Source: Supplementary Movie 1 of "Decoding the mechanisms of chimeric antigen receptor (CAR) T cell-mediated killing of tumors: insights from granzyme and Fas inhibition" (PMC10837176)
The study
The authors pair individual human CD19-specific CAR T cells with tumor cells and ask which cytotoxic pathways the T cells use, by overexpressing the granzyme B inhibitor PI9 in tumor cells or by blocking granzymes or Fas ligand.

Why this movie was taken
It is an example from the single-cell time-lapse assay in nanowells (TIMING), using the parental NALM6 leukemia line (no PI9 overexpression) without inhibitors. One well is shown, with one effector and one target. Green is the CAR T cell (CD19R.4-1BBζ; PKH67 dye), red is the NALM6 tumor cell (PKH26 dye), and purple is the death marker (Annexin V Alexa Fluor 647), overlaid on brightfield. The methods give 73 time points over 6 h for suspension cells, so about 5 min apart. The printed clock is HH:MM and runs from 00:00 to 06:00. Scale bar 25 µm. Text beside the well is added annotation.

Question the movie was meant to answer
How do the CAR T cell and the tumor cell behave towards each other over 6 h, do they make contact and for how long, and does the death marker appear on either cell, and when?

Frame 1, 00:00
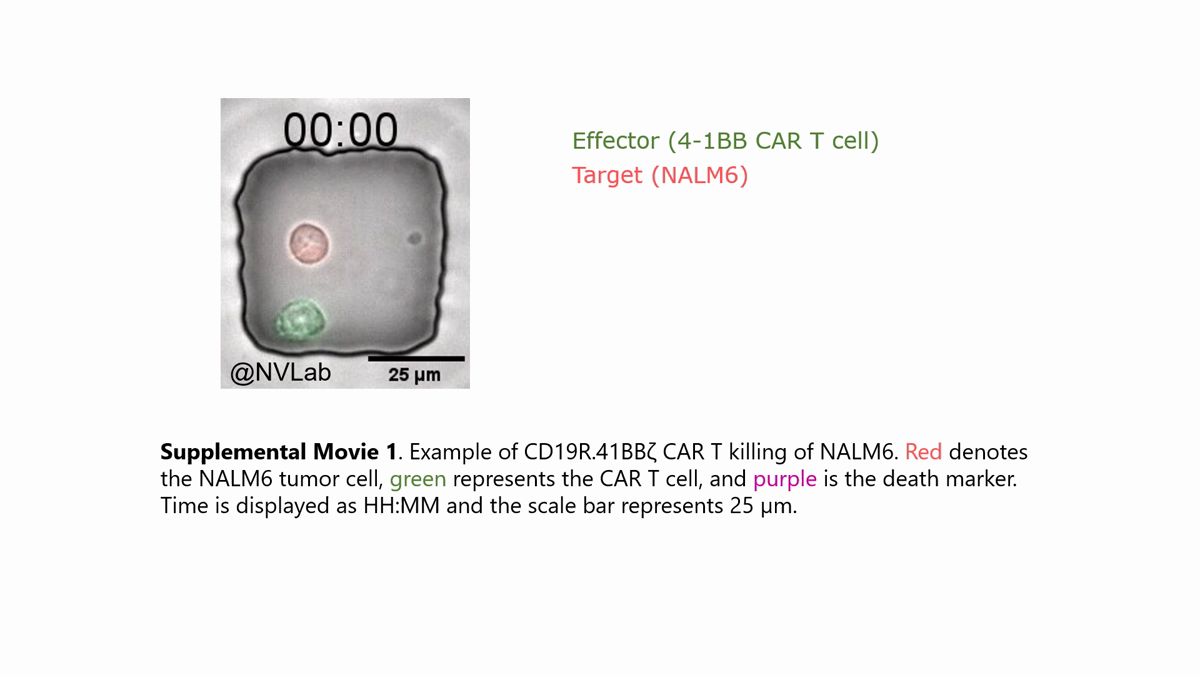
A CAR T cell kills by touch, and here one is confined with a single CD19-bearing NALM6 B-leukemia cell, so any encounter can be assigned to this pair. The T cell's receptor binds CD19 and signals through its CD3ζ tail, with 4-1BB supplying costimulation. In other work, this engagement builds a synapse, turns the T cell's secretory machinery toward the target and releases perforin and granzymes, while Fas ligand can trigger death receptors in parallel. Both routes can activate caspases and expose phosphatidylserine, which Annexin V binds; it also enters cells whose membrane has ruptured, so it reports death but not the route. Because this NALM6 cell lacks added PI9 and no inhibitor is present, both routes should be open, making this the reference case.

At the start the pair has not engaged: roughly 9 µm of medium separates the cells, too far for receptor to meet CD19 unless one moves. The NALM6 cell is round, smooth-edged and about 10 µm across, as expected of an intact, non-adherent leukemia cell. The CAR T cell is slightly larger and irregular, with a tapered side, suggesting an active cortex and probably motility, though one frame cannot show migration. Neither cell carries detectable Annexin V, so both begin alive by this marker.

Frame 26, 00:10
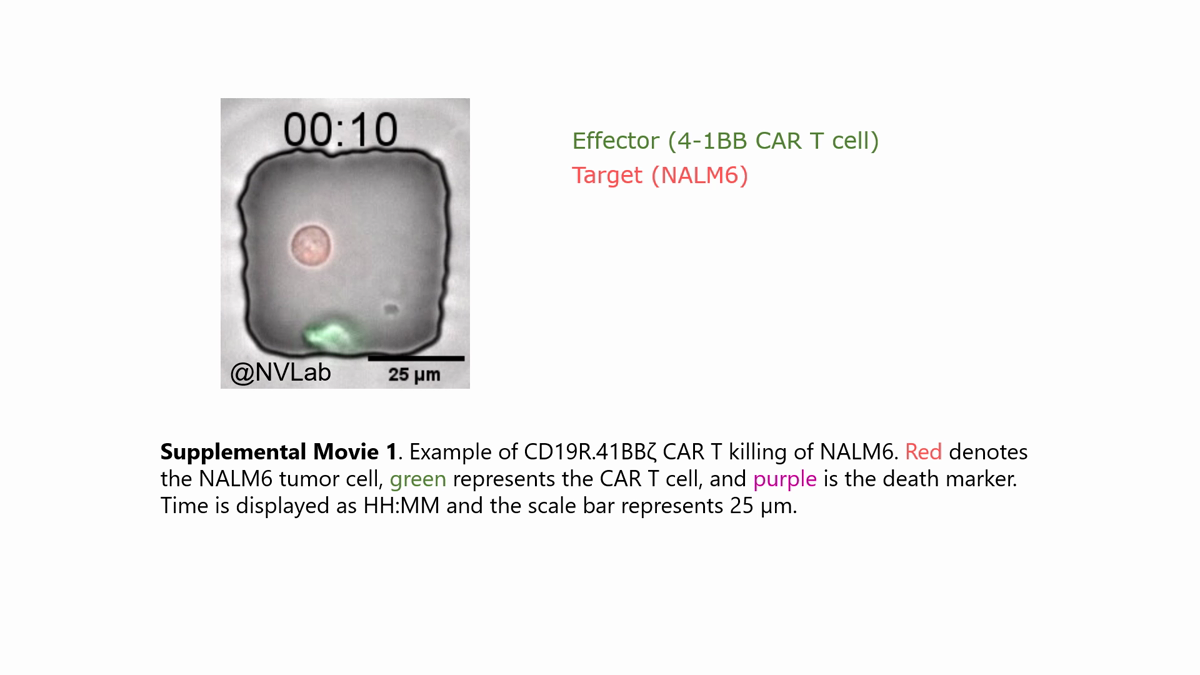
The CAR T cell has become motile, but it is not heading for its target. It stays nearly in place through 00:05, rounding up slightly, then by 00:10 has moved about 9 µm along the well wall and stretched into a tapered, flattened shape. That is a minimum of nearly 2 µm/min, which fits amoeboid crawling, in which actin pushes the front forward while myosin contracts the rear. A loose particle shifts in the same interval, so fluid may contribute, but the T cell's change of shape and the nearly stationary NALM6 cell favour active movement. The T cell's brighter, blurred signal probably reflects bunching or moving out of focus at the wall, rather than activation.

The gap to the NALM6 cell has widened to roughly 13–14 µm, so this looks like undirected searching before any CD19 engagement. The NALM6 cell remains round and smooth, and neither cell shows Annexin V.

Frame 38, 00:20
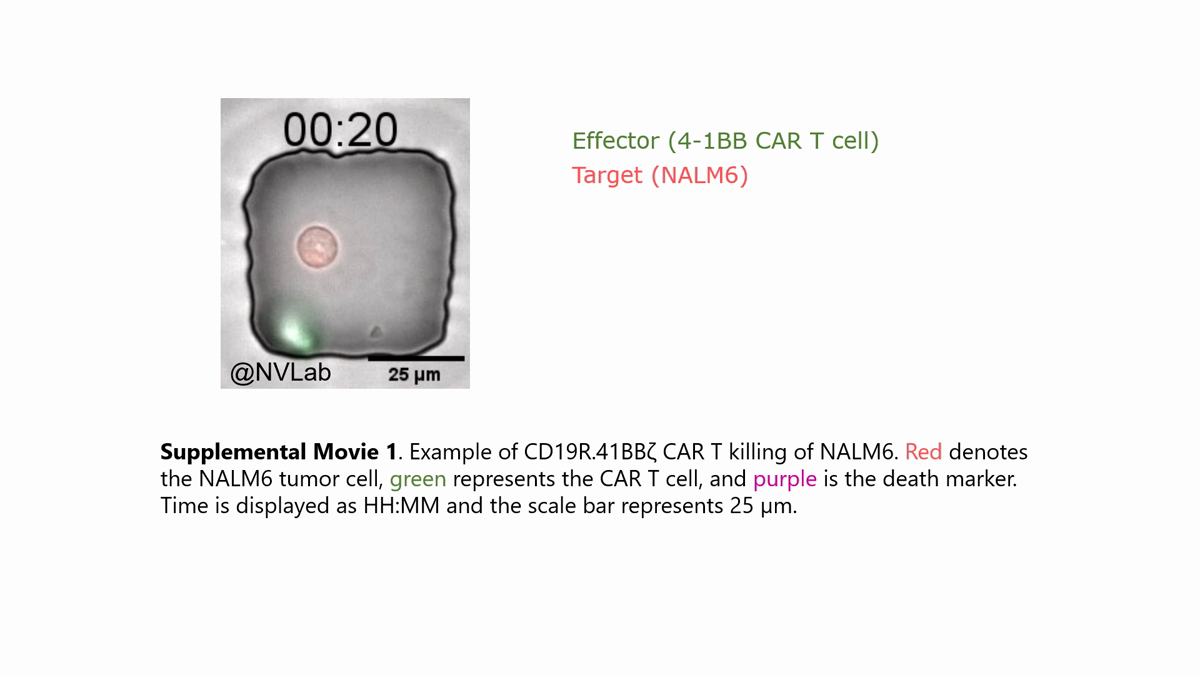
The CAR T cell is still searching: it turns toward the NALM6 cell, then pulls back without a visible contact. By 00:15 it has left the wall and stretched to about 20 µm, with a broad end facing the target and a narrow tail still at the wall. This is the typical shape of a polarized, crawling T cell, probably with an actin-rich front and a myosin-contracted uropod. Its body has moved about 14 µm, nearly 3 µm/min, which strengthens the case for active migration.

The front comes within roughly 5 µm of the NALM6 cell, but by 00:20 the T cell has shortened into the well corner and the gap is again about 10 µm. Its blurred signal suggests it has partly left the focal plane, perhaps against the wall. A brief touch between time points cannot be excluded, but no stable synapse formed. The approach may therefore be chance rather than attraction. The NALM6 cell stays in place, round and smooth, and neither cell shows Annexin V.

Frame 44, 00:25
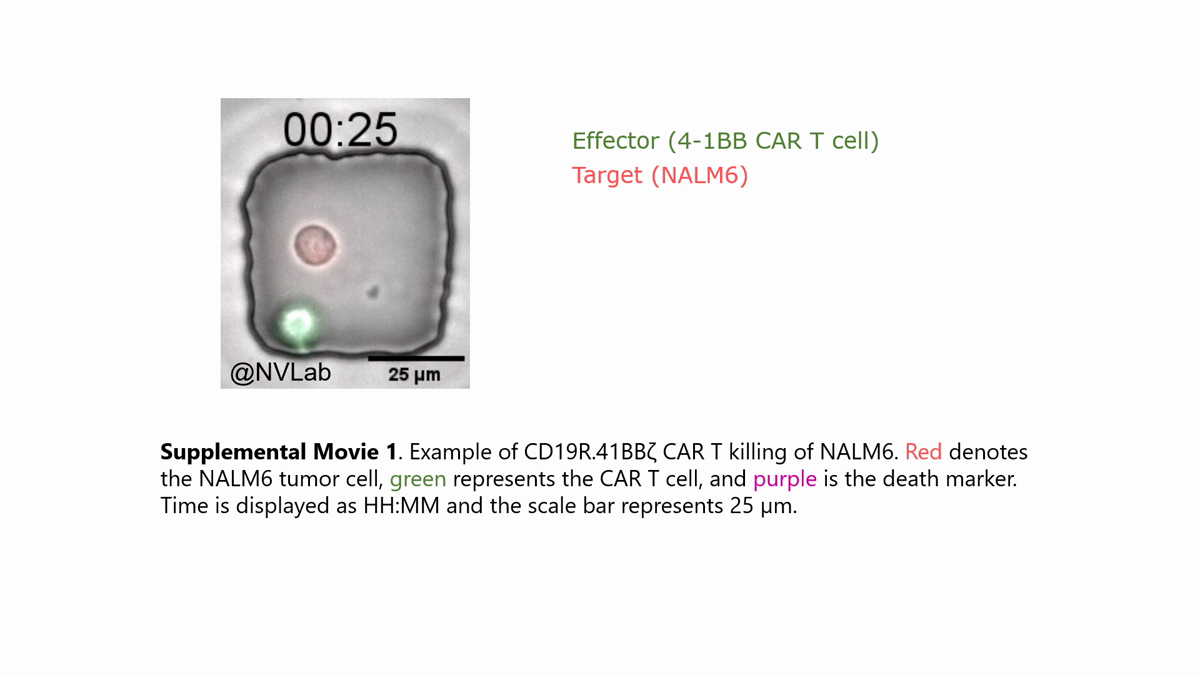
The CAR T cell has paused its search and rounded up instead of advancing on its target. Its body shifts only about 2 µm, well below its earlier pace of nearly 3 µm/min, and it changes from an oblique, smeared shape to a compact, nearly round one about 10–11 µm across. A thin strand still runs from it to the well wall, probably a uropod or retraction fibre left adhering there. T cells commonly alternate between polarized runs and rounded pauses. Here the front has probably collapsed while cortical tension rounds the body before a new front forms. The brighter, sharper PKH67 signal fits rounding and a small focus change, and does not indicate activation.

The gap to the NALM6 cell remains about 9–10 µm, so the CAR still has no visible access to CD19 and this pause is not a synapse-induced stop. The NALM6 cell stays round and smooth, and neither cell shows Annexin V.

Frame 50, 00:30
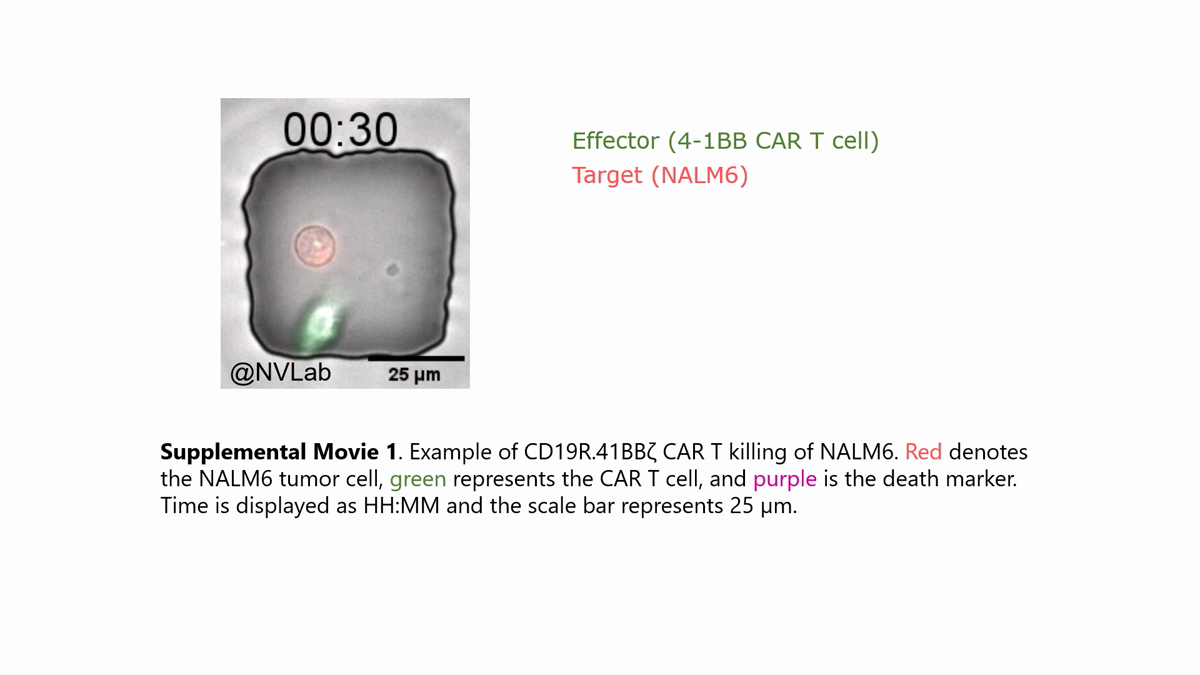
The CAR T cell has ended its rounded pause and repolarized, stretching from about 11 µm to roughly 15–20 µm, depending on how much of its faint leading end is counted. Its body has shifted about 6 µm sideways, but the narrow end still meets the wall where the strand attached at 00:25. That supports the reading of an adherent uropod: the cell has probably pushed out a new actin-rich front while its rear held on. A loose particle moved a similar distance, so flow may contribute, but drift alone would not explain the elongation around a fixed tail.

The new front points into the well, somewhat to the side of the NALM6 cell, and a gap of about 7–8 µm remains. This is renewed searching, with no evidence of homing or synapse formation. The NALM6 cell remains in place, round and smooth; its altered rim and texture accompany a focus change. Neither cell shows Annexin V.

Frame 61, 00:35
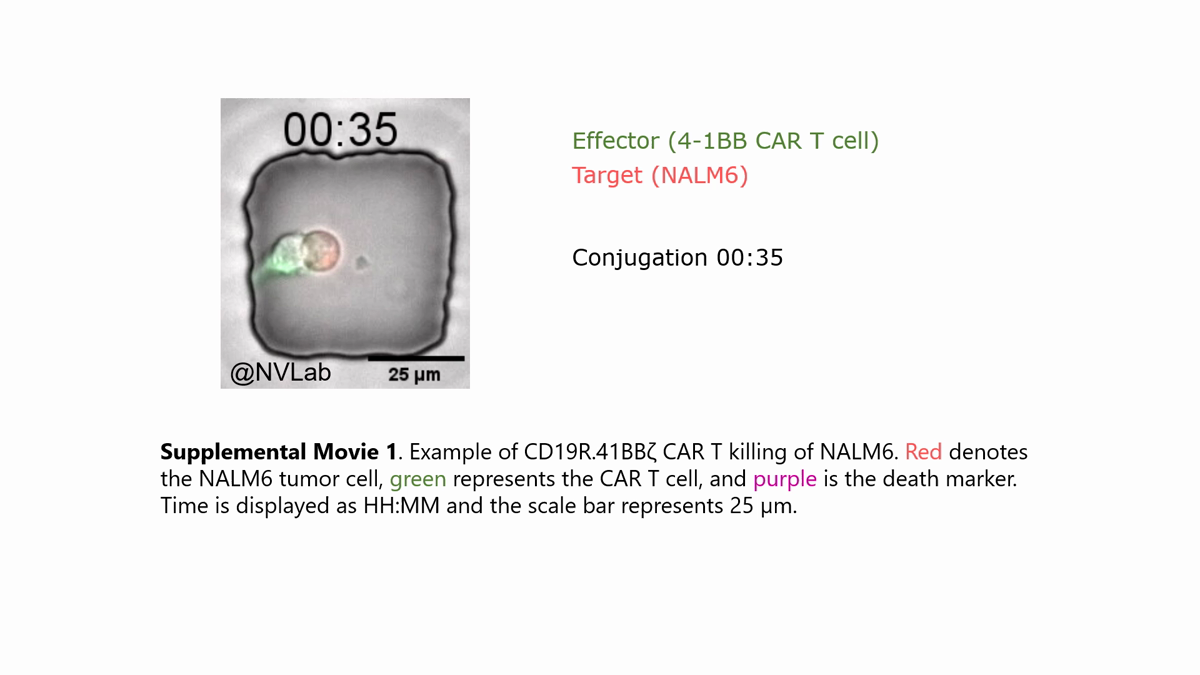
The CAR T cell has reached its target, giving its receptor the first visible access to CD19; the authors also mark conjugation at 00:35. Its body has travelled about 20 µm, or roughly 4 µm/min, the fastest run so far. The earlier wall attachment has let go, and the cell has swung round to the opposite side of the NALM6 cell from where its front was pointing, so this looks more like a chance encounter than straight homing. A loose particle moved about 8 µm, so flow may have helped.

The broad front now presses against the NALM6 cell while a tapered tail trails to the side wall, so the T cell still has a crawling shape. CD19 binding has probably begun CD3ζ signalling and local actin spreading, but one frame cannot show a mature synapse or granule release. The NALM6 cell has shifted only 1–2 µm and remains round, and neither cell shows Annexin V: contact precedes any detectable death.

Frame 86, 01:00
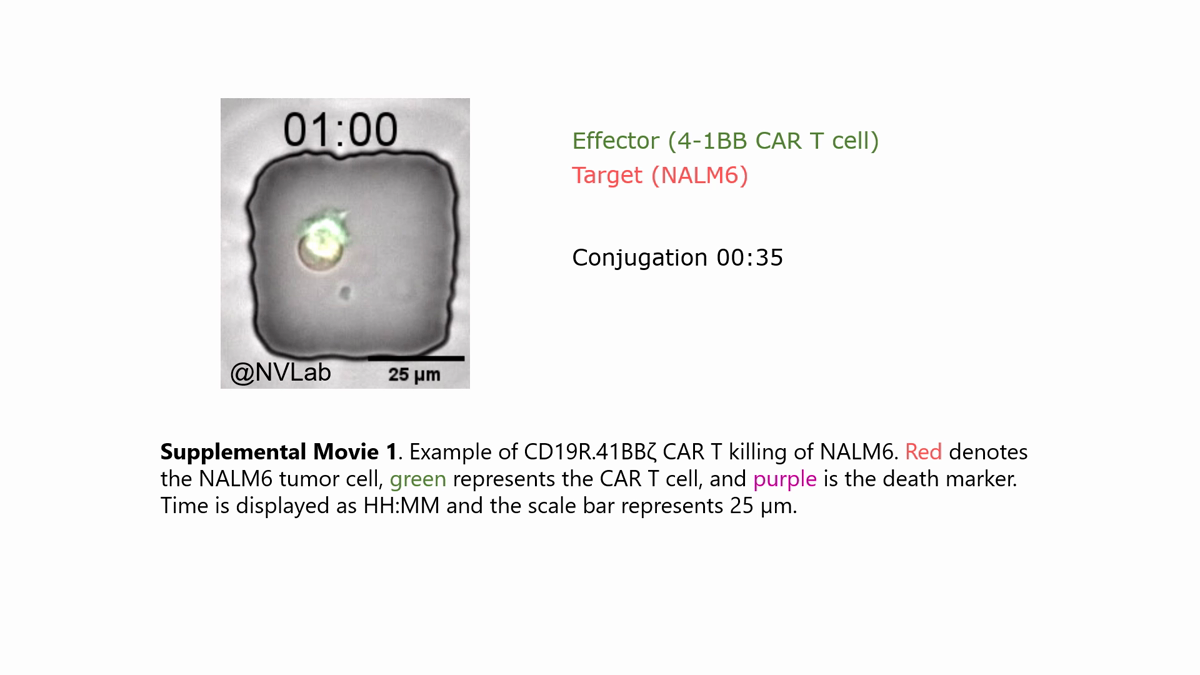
The CAR T cell has turned its encounter into a sustained conjugate, staying on the NALM6 cell at every time point for about 25 min. By 00:40 it has withdrawn its wall-anchored tail and rounded up against the target, as expected when receptor engagement overrides crawling, so CD19 binding has probably delivered a stop signal.

The contact is not fixed. The T cell sits beside the NALM6 cell until 00:45, slides over or under it until the two overlap almost completely at 00:55, then emerges on the far side by 01:00 with ragged protrusions pointing away from the target. It may be crawling across the target surface while still signalling, a mobile synapse, although rotation of the pair could contribute. The protrusions show an active cortex and could precede detachment.

The NALM6 cell stays round and smooth with no clear Annexin V; the mixed dye signal reflects overlap. Any lethal hit delivered by now has not visibly exposed phosphatidylserine.

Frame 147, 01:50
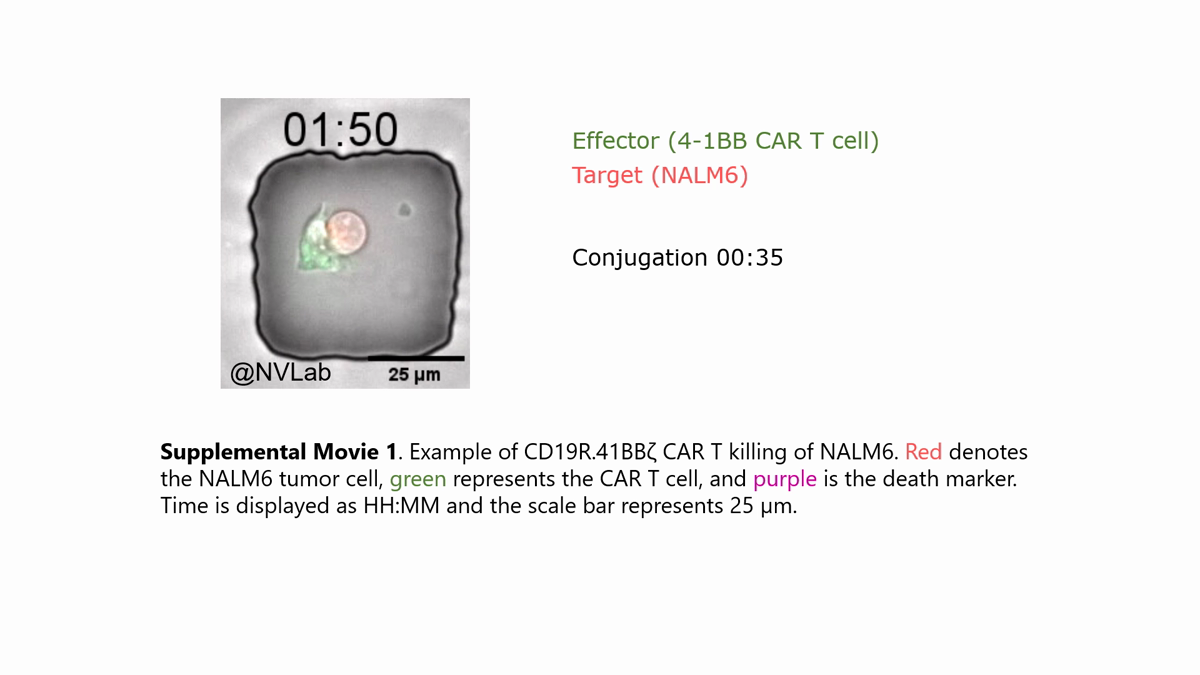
The CAR T cell keeps its grip on the target while repeatedly changing sides: the two touch at every sampled time, giving about 75 minutes of conjugation, so the ragged protrusions at 01:00 did not lead to visible detachment. The T cell lies on a different side at each time point from 01:05 to 01:30, and its shape alternates between a ragged sheet (01:10), a compact cell (01:15), an elongated one (01:25) and a spread one (01:30). At 01:35 it again overlaps the target almost completely, then spreads on the opposite side from 01:40, its actin cortex probably driven by both CAR signalling and adhesion to the well floor.

Between 01:10 and 01:30 the T cell moves about 10–12 µm in each 5 minutes while the NALM6 cell moves about 4–7 µm, mostly the opposite way. Such paired movement favours the conjugate pivoting, with the T cell pulling its non-adherent target around, although crawling over the target's surface, as the overlap at 01:35 suggests, probably contributes. In other work, T cells held on small stimulatory spots for hours without a stable synapse (PMC5775504), so this motion need not mean weak engagement. The synapse itself is not resolved.

The NALM6 cell stays round and unblebbed, and neither cell shows clear Annexin V. Prolonged contact has therefore not yet produced detectable death; granule or Fas ligand signalling may already have begun unseen.

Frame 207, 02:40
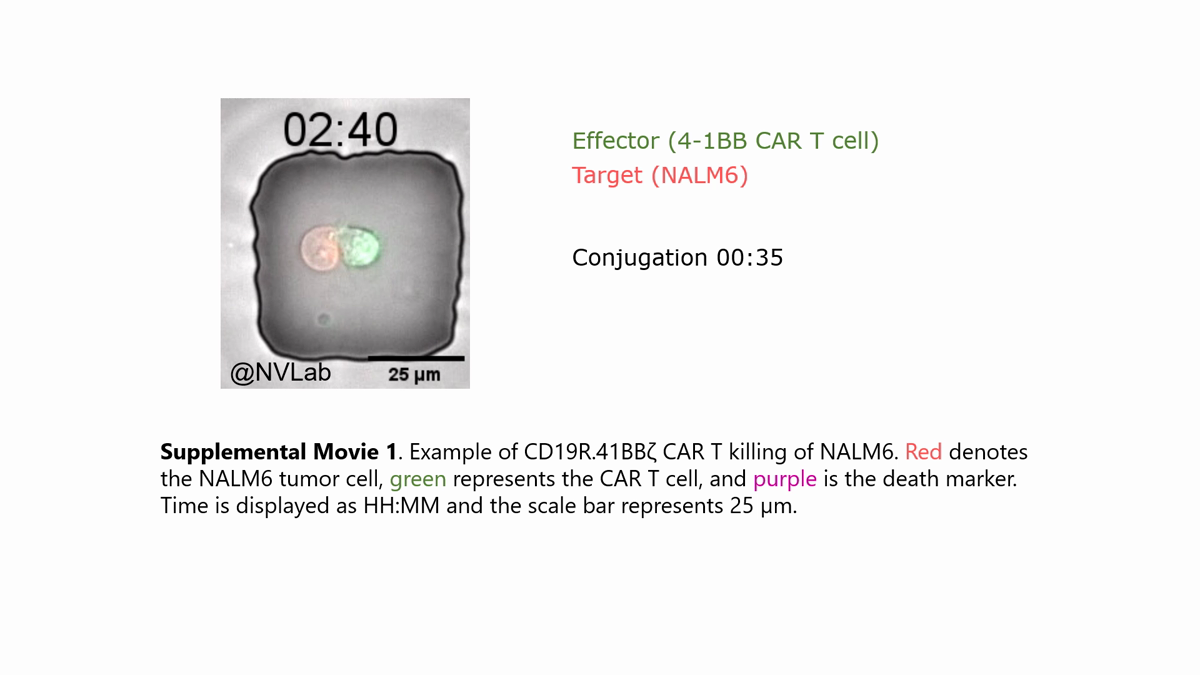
The CAR T cell stays engaged but does not settle: it touches the NALM6 cell at every sampled time, making about 125 minutes of conjugation without visible death. In other work, 4-1BB CARs held their targets longer than CD28 CARs did (PMC11721525), so a lengthy contact suits this receptor. The T cell repeatedly changes sides. At 02:05 only a narrow contact joins it to the target, at 02:10 the two overlap almost completely, and by 02:15 the T cell has emerged on the other side with a broad contact. CAR–CD19 and integrin bonds probably hold locally while actin and myosin remodel the rest of the cell.

Between 02:05 and 02:15 the T cell shifts about 15 µm but the target only 6–7 µm, so crawling over the target, which the overlap supports, probably adds to the pivoting proposed earlier. The T cell wraps thinly around one side at 02:20, rounds up by 02:30, is spread and ragged again at 02:35, then crosses some 17 µm to the opposite side and is compact at 02:40. This rounding is brief and not evidence of a fixed synapse.

The NALM6 cell remains round and unblebbed, and neither cell shows clear Annexin V. Its fainter rim at 02:40 could reflect focus. The killing signal may still be subthreshold, or early apoptosis may be under way unseen.

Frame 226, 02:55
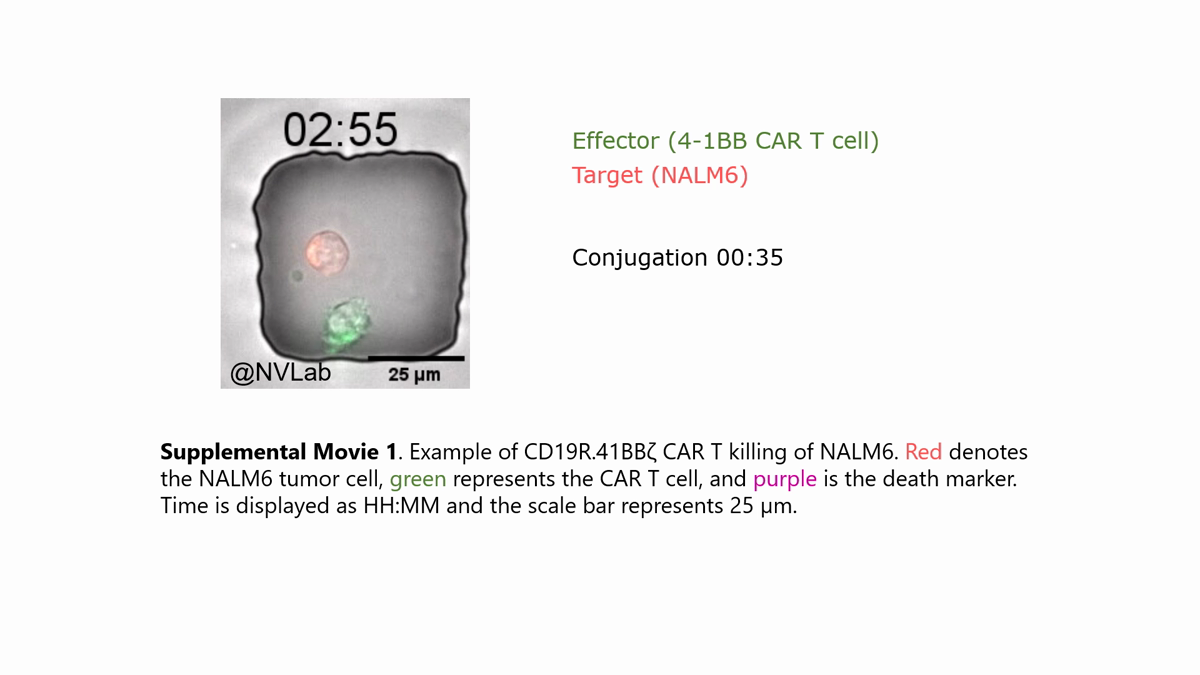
The CAR T cell has let go of its target before Annexin V appears, ending about 135 minutes of conjugation. At 02:45 it still presses broadly on the NALM6 cell but extends a pointed protrusion away from it. By 02:50 it has swung some 18–19 µm to the other side, stretched to nearly 20 µm and touches only at its vesicle-rich end, with a pale front pointing away. By 02:55 it lies near the well wall, ragged and roughly 6–7 µm from the target, with no visible bridge. Repolarized crawling probably overcame the remaining CAR–CD19 and integrin bonds.

The NALM6 cell becomes angular at 02:50, with PKH26 signal concentrated toward the contact, then rounds again without shrinking or blebbing. The PKH26 patch stays on that side at 02:55, when the T cell is well away, so it is not just overlap. Pulling at the last attachment may have gathered membrane there, but this could also be the target's first apoptotic remodelling.

Neither cell shows clear Annexin V. In other work, target caspase activation promotes killer-cell release, so a lethal hit may already be delivered; equally, the T cell may have left without one. Detachment alone cannot distinguish these.

